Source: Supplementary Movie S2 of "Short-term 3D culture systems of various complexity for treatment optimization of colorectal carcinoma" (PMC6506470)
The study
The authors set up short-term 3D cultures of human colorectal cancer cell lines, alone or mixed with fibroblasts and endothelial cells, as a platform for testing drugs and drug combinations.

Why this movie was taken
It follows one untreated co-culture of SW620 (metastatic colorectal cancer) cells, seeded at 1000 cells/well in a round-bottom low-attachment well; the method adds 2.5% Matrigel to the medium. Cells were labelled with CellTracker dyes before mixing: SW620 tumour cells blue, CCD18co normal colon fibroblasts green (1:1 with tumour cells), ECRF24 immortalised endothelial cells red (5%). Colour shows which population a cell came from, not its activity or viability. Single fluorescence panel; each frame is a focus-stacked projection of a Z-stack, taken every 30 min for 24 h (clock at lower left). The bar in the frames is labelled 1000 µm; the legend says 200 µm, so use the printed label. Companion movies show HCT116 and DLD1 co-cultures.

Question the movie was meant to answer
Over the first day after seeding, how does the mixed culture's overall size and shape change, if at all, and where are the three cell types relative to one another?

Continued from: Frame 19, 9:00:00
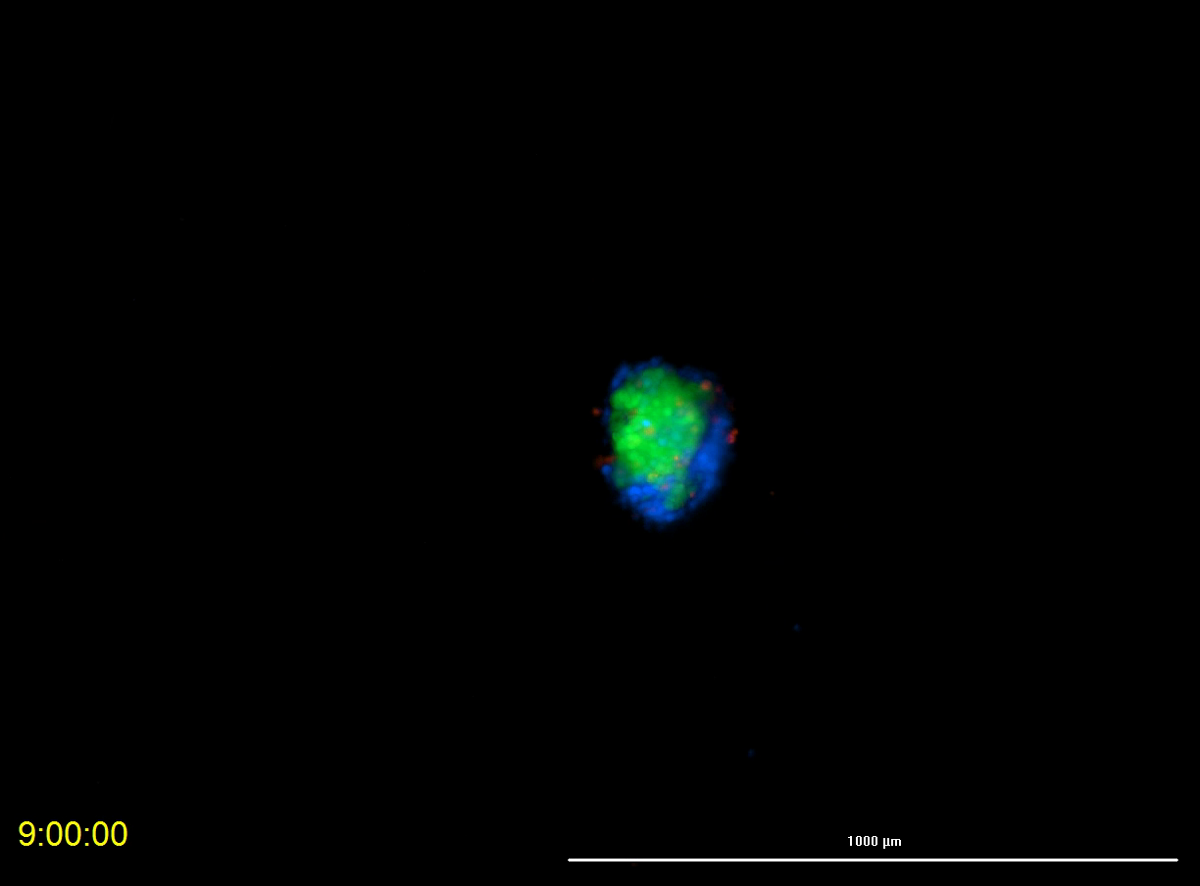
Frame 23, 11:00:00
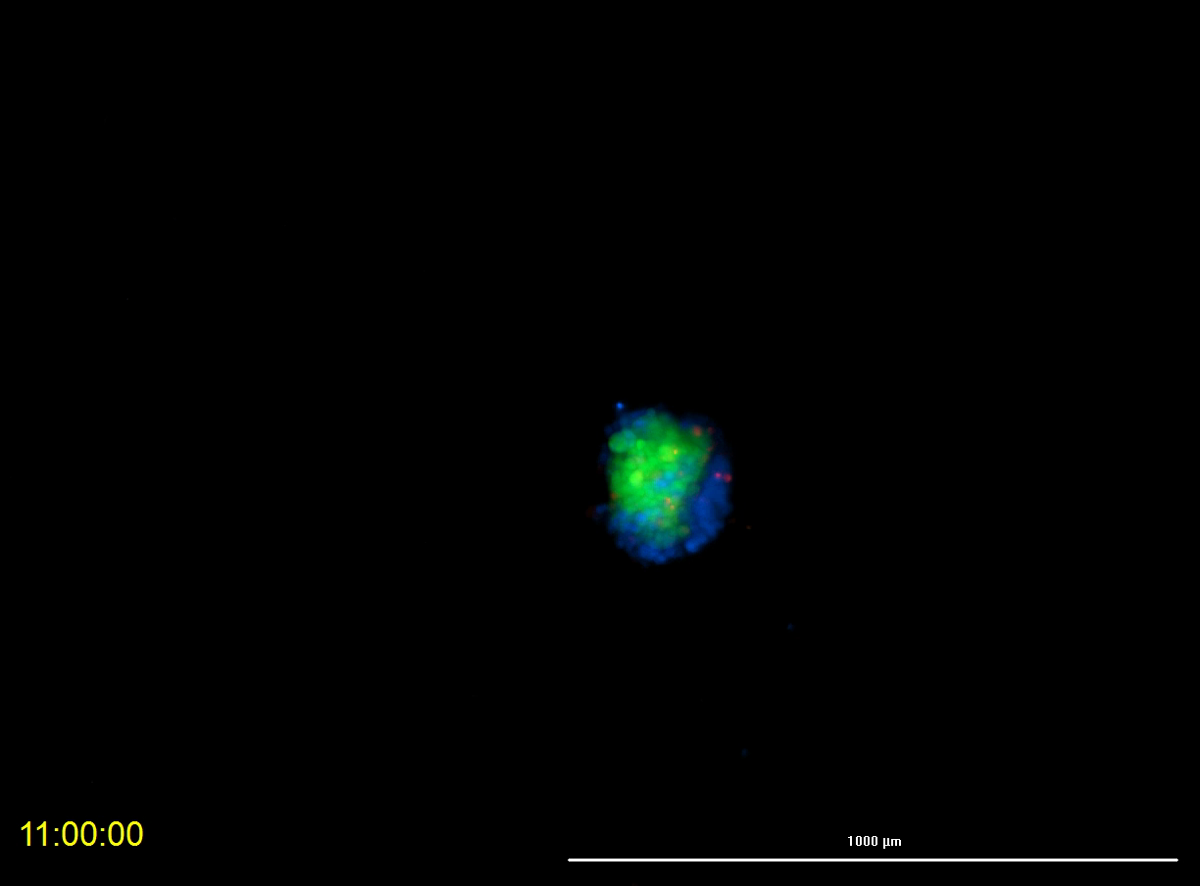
The microtissue makes only a small further contraction, its body shortening from about 0.28 to 0.27 mm while its width barely changes, a loss of about 5% in projected area. The steady core shape suggests that fibroblast tension is now nearly balanced by packed cells. SW620 cells keep their rim; the lower cap meets the flank crescent across little more than a thin seam and overlaps more with fibroblasts, through slight turning in depth or local mixing.

The rim endothelial cell now lies within the tumour crescent's outline as two beads, so it has attached, but one fragmented cell and two neighbours look alike. Endothelial cells on the opposite side fade, probably buried or out of focus.

The body slides roughly 70 µm further past two almost stationary tumour cells, fastest before 10:00. The endothelial-labelled speck follows and closes in, again favouring a tether. A bright SW620 cell, probably one that overlay the core, emerges at the trailing edge, perhaps weakly held and left behind.

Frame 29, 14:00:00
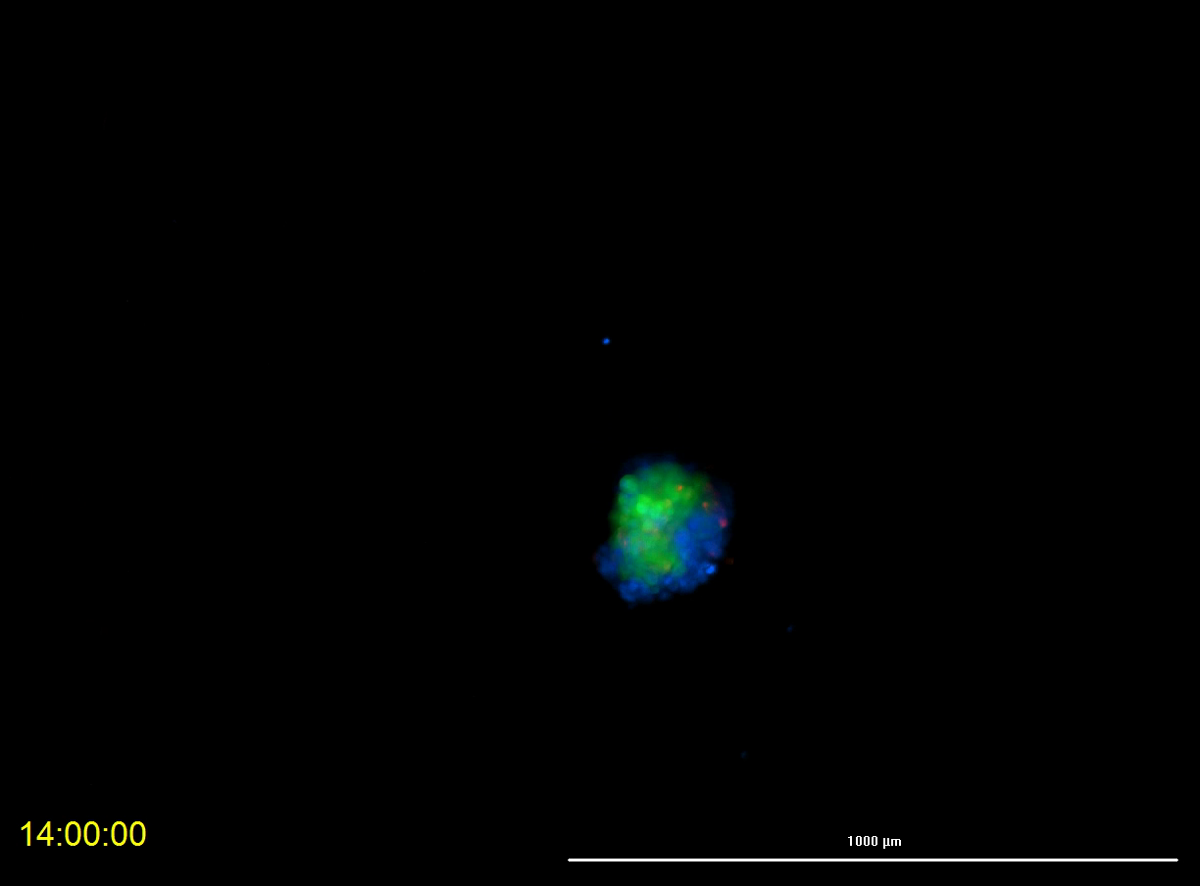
The microtissue is still tightening slowly while it shifts position and rearranges: its length falls from about 0.27 to 0.24 mm and its width from about 0.22 to 0.21 mm, costing some 10-13% of its projected area, so fibroblast tension probably still slightly outweighs the resistance of packed cells. It slides some 70 µm past two stationary tumour cells at a steady pace, so something still moves it, probably Matrigel tethers or the well's slope.

The SW620 cell I thought was left behind then separates abruptly. It stays put until 12:00, jumps about 70 µm away from the body by 12:30, then slows to a near halt. Such a decaying jump, too fast for crawling, suggests a stretched matrix strand recoiling after its attachment broke, though local flow is possible.

The two endothelial beads move apart, from about 16 to 40 µm, which favours two cells over one. The flank tumour patch simultaneously spreads across the projected face, so turning in depth could explain both. Fibroblasts still hold the centre, and the endothelial-labelled speck reaches the tumour rim.

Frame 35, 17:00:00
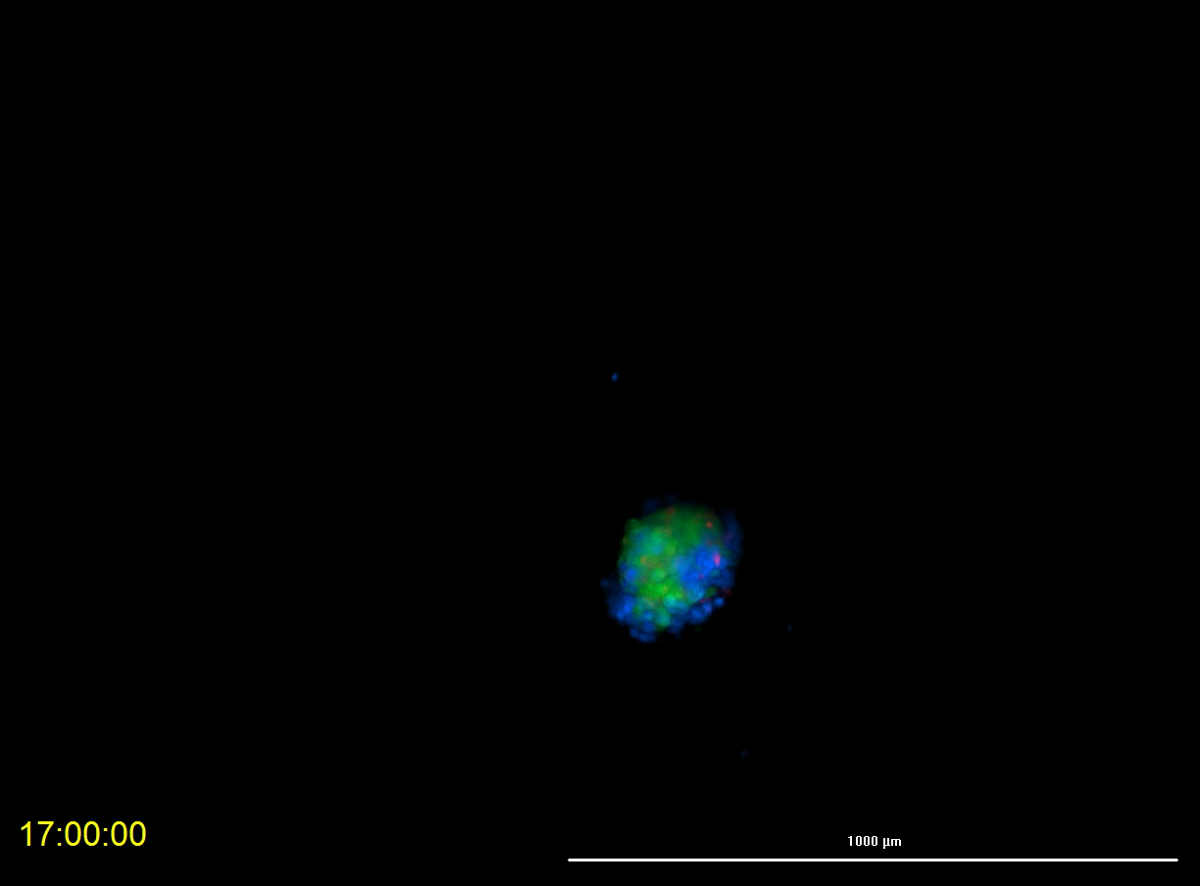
The microtissue has stopped shrinking overall (still about 0.23 mm across) and now moves and rearranges, so fibroblast tension and packing appear close to balanced. It slides another 65 µm or so past the two stationary tumour cells, slowly at first, then fairly steadily after 14:30.

The separated SW620 cell now follows by a similar distance, staying about 330 µm from the body's centre. This corrects my reading of a clean break: it is probably still linked by Matrigel, though both could be drifting in a flow if the stationary cells are anchored.

Tumour cells along the lower flank become distinct beads with a dark seam behind them, consistent with weak SW620 cohesion, although sharper focus could contribute. Others now show across the fibroblast-rich face as its signal dims. Turning in depth or local intermixing could explain that; the dye cannot report lost activity.

The brighter endothelial bead shifts inward by 15:00, then rides with the mass. The beads end about 60 µm apart, strengthening the case for two cells.

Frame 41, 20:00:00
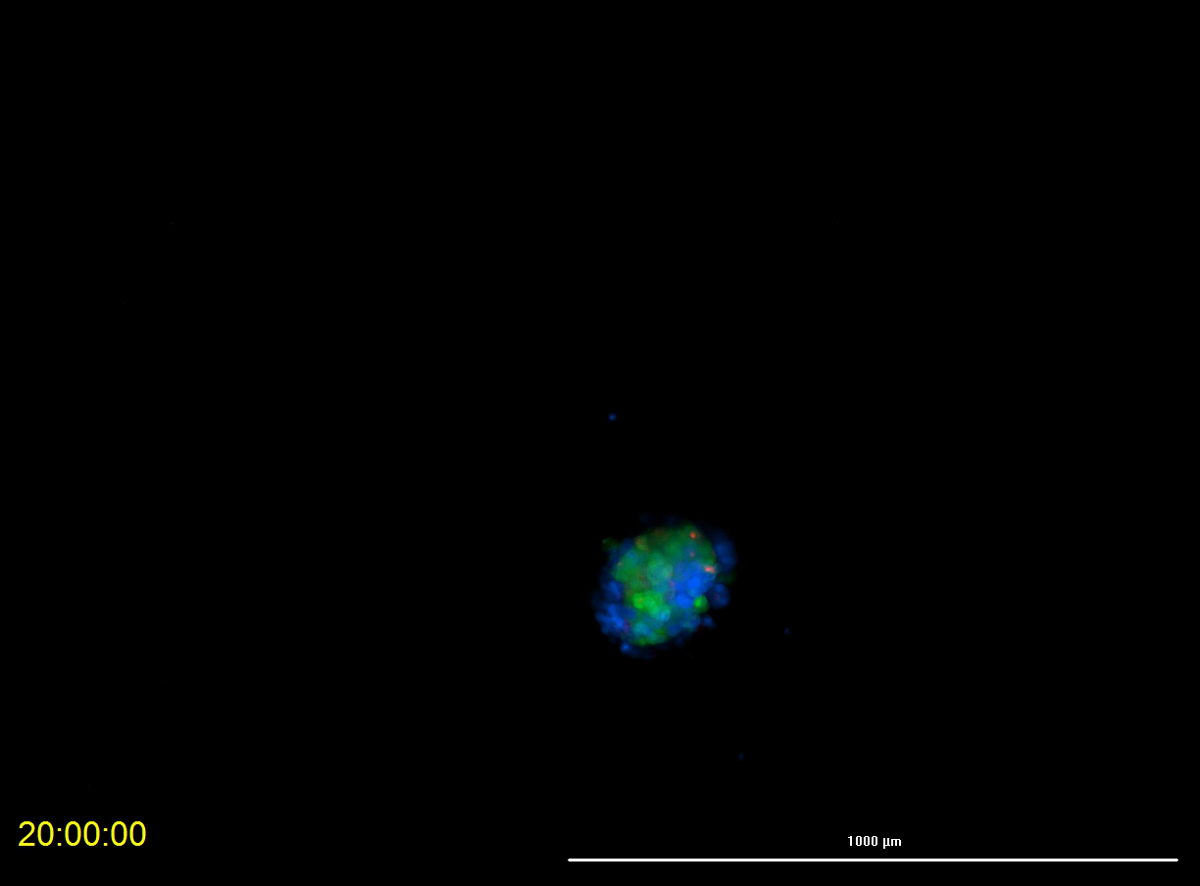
The microtissue holds its size at about 0.23 mm, and its slide almost stops: measured against the two stationary tumour cells it moves only some 10-20 µm, compared with about 65 µm over the previous three hours. The separated SW620 cell keeps coming, however, in uneven steps totalling roughly 60 µm, so its distance from the body's centre falls from about 330 to 290 µm. Shared drift would not close that gap so easily, so this favours a Matrigel link being reeled in by the fibroblasts, although sliding down the well remains possible.

Fibroblasts now show within the tumour rim. One emerges on the lower flank from about 18:00 and stands out as a rounded cell among SW620 cells, while another protrudes from the opposite upper margin from about 18:30. The fibroblast-rich core with its tumour rim is therefore becoming patchier, through local intermixing or turning in depth. The two endothelial beads stay about 60 µm apart, which argues against a large turn at that flank.

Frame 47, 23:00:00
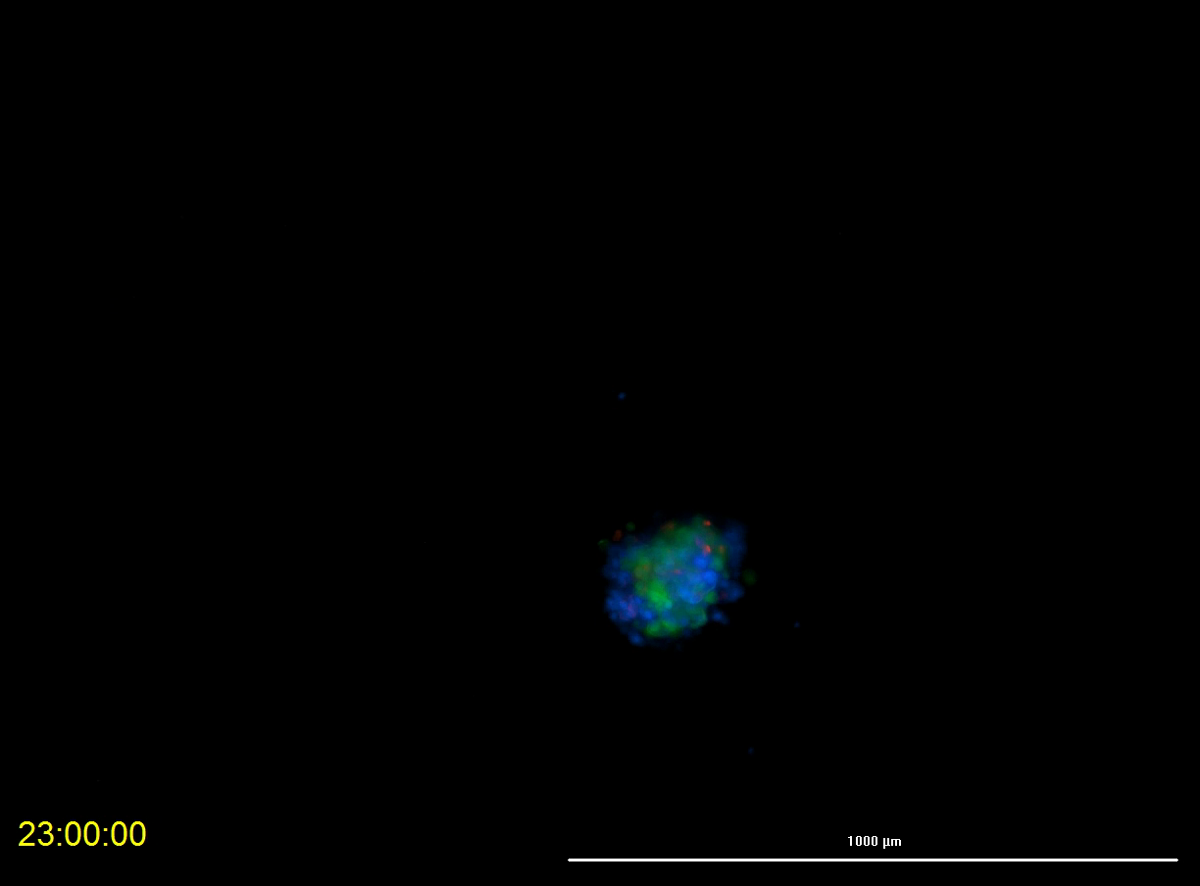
The microtissue has reached a mechanical plateau: it stays about 0.21-0.24 mm across and barely moves against the two stationary tumour cells, while its edge keeps remodelling. Fibroblast tension therefore probably holds the packed core but does not secure every surface cell.

Fibroblast- and endothelial-labelled bodies stand apart along the upper margin by 22:30, and another fibroblast-labelled one, against the opposite flank until then, stands clear of it from about 22:00. These could be loosely attached cells or shed fragments. The rounded flank fibroblast I noted keeps its place among the SW620 cells through the interval, though it dims, so real local intermixing is likelier than a passing turn or focus change. A weak endothelial signal stays within the lower SW620 patch and becomes slightly clearer from 22:30. The two endothelial beads close from about 60 to 40 µm, mainly as the lower one shifts inward, suggesting local rearrangement or slight turning.

The separated SW620 cell moves outward to 22:00, then partly returns, ending about 25 µm farther away. This weakens my reeling-in reading and favours an elastic tether or local flow.

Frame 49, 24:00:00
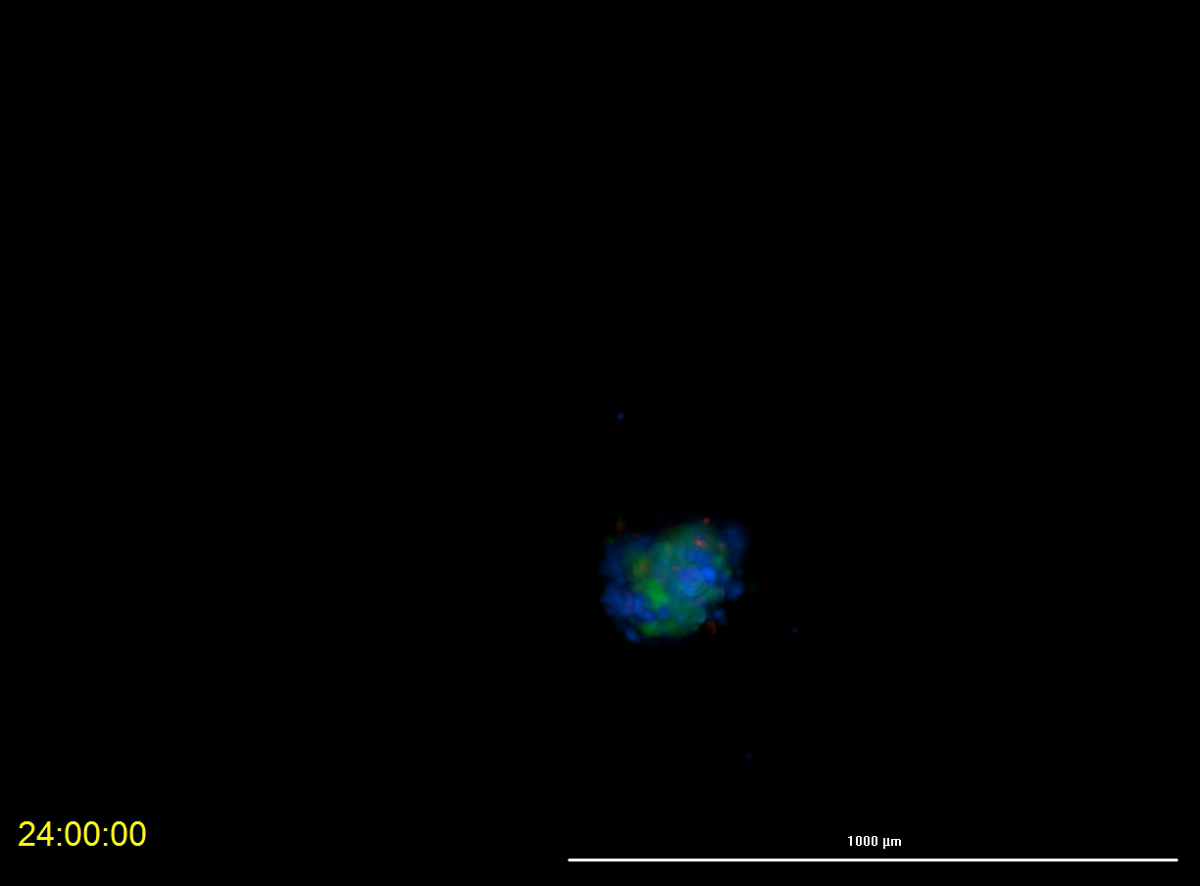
The co-culture ends its first day as a stable, lopsided microtissue: its body stays about 0.24 by 0.20 mm, against 0.65 by 0.8 mm at seeding. It shifts only about 10 µm against the two reference tumour cells, so fibroblast tension and packing still appear balanced. The fibroblast core is no longer clear in projection: tumour label outshines fibroblast label over about two thirds of the inner face, against about a quarter at 11:00. Tumour cells overlying the core, intermixing and fading fibroblast label could all contribute. Endothelial cells remain few and dispersed, with no network visible.

The margin stays unsettled. An irregular endothelial-labelled body appears beside the lower flank by 23:30 and persists, probably a loosened cell or fragments, or something newly in focus. The endothelial body at the opposite margin moves slightly outward beside a fibroblast-labelled one, while the separate fibroblast-labelled body on the flank fades.

The separated SW620 cell reverses, closing from about 315 to 280 µm from the body's centre. Its swings with net approach since 17:00 strengthen the elastic Matrigel-link reading, though local flow remains possible.

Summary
Three rounded, loosely settled cell populations become one compact microtissue, probably because fibroblast actomyosin pulls on neighbouring cells and on dilute Matrigel. At 0:00 the cells form a gap-filled oval about 0.65 by 0.8 mm. By 1:30 the fibroblasts have joined into a dense, lobed core, and the culture spans about 0.37 by 0.38 mm. Endothelial and SW620 cells turn and move inward with it, then the whole mass rocks part of the way back by 2:30, so force already passes through it. Loose edges then draw in until about 6:30, when the last large gaps have closed. By 9:00 the body has rounded, with a fibroblast centre and SW620 crescents and caps along its margin.

Contraction then slows, costing roughly another 15% of the projected area by 14:00 before it levels off, as expected if tension comes into balance with packed cells. From about 6:30 to 17:00 the body slides past nearly stationary tumour cells, pulled by matrix or moved by the well's slope or flow, then largely settles. From 17:00 to 24:00 its size is nearly steady, but SW620 signal spreads over the fibroblast face and a few cells or fragments loosen at the margin.

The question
The movie answers the size and shape part clearly and the arrangement part partly. The co-culture shrinks from about 0.65 by 0.8 mm (0:00) to 0.24 by 0.20 mm (24:00), losing roughly 90% of its projected area, mostly by 1:30. It passes from loose oval to lobed network (0:30) and lobed core (1:30), rounded body (9:00) and lopsided compact mass (24:00).

At seeding, fibroblasts fill the centre, and SW620 and most endothelial cells lie toward the margin. This core-rim pattern is plainest at 9:00. It then blurs: by 24:00 tumour signal outshines fibroblast signal over about two thirds of the inner face, and endothelial cells are sparse and dispersed. The projection cannot separate mixing from overlay or turning, or show buried cells. The cause of compaction is untested here.

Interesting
First, most compaction occurs within 90 minutes, while fibroblasts coalesce. The HCT116 and DLD1 companion wells also begin with fibroblasts inside and tumour cells outside and lose about 65-75% of their area by 1:30 (about 80% here). Speed and layout therefore probably depend on something shared, such as fibroblasts, Matrigel or settling, more than on the tumour line. In other work, SW620 cells lacking adhesion stay loose at the bottom of such wells [PMC5773514], so settling alone is unlikely to suffice. I am confident of the timing, moderately of the cause. Omitting fibroblasts or Matrigel, or blocking myosin with blebbistatin, would test it.

Second, a separated SW620 cell jumps about 70 µm from the body between 12:00 and 12:30, then follows it in uneven swings, ending about 280 µm from its centre. Elastic Matrigel strands could recoil and transmit force at this range. My confidence is low to moderate, because flow could contribute, and the cell's label fades by about 70%, so it may be dying or leaving focus. Fluorescent matrix, tracer beads and laser cutting would tell.

Third, endothelial cells dwindle from about 50 distinct bodies to a few faint or irregular ones, with no visible network. About 80% of their signal is gone by 2:30, here and in both companions, which favours burial during compaction over slow death, though bleaching or dye loss could add. Fibroblast signal falls later, by about 60% from 9:00 to 24:00, against about 35-40% in the companions and about 27% for the SW620 label here; tumour cells covering them, dye loss or death are all possible. Caspase and viability dyes, stable nuclear reporters and cleared 3D imaging would separate these.

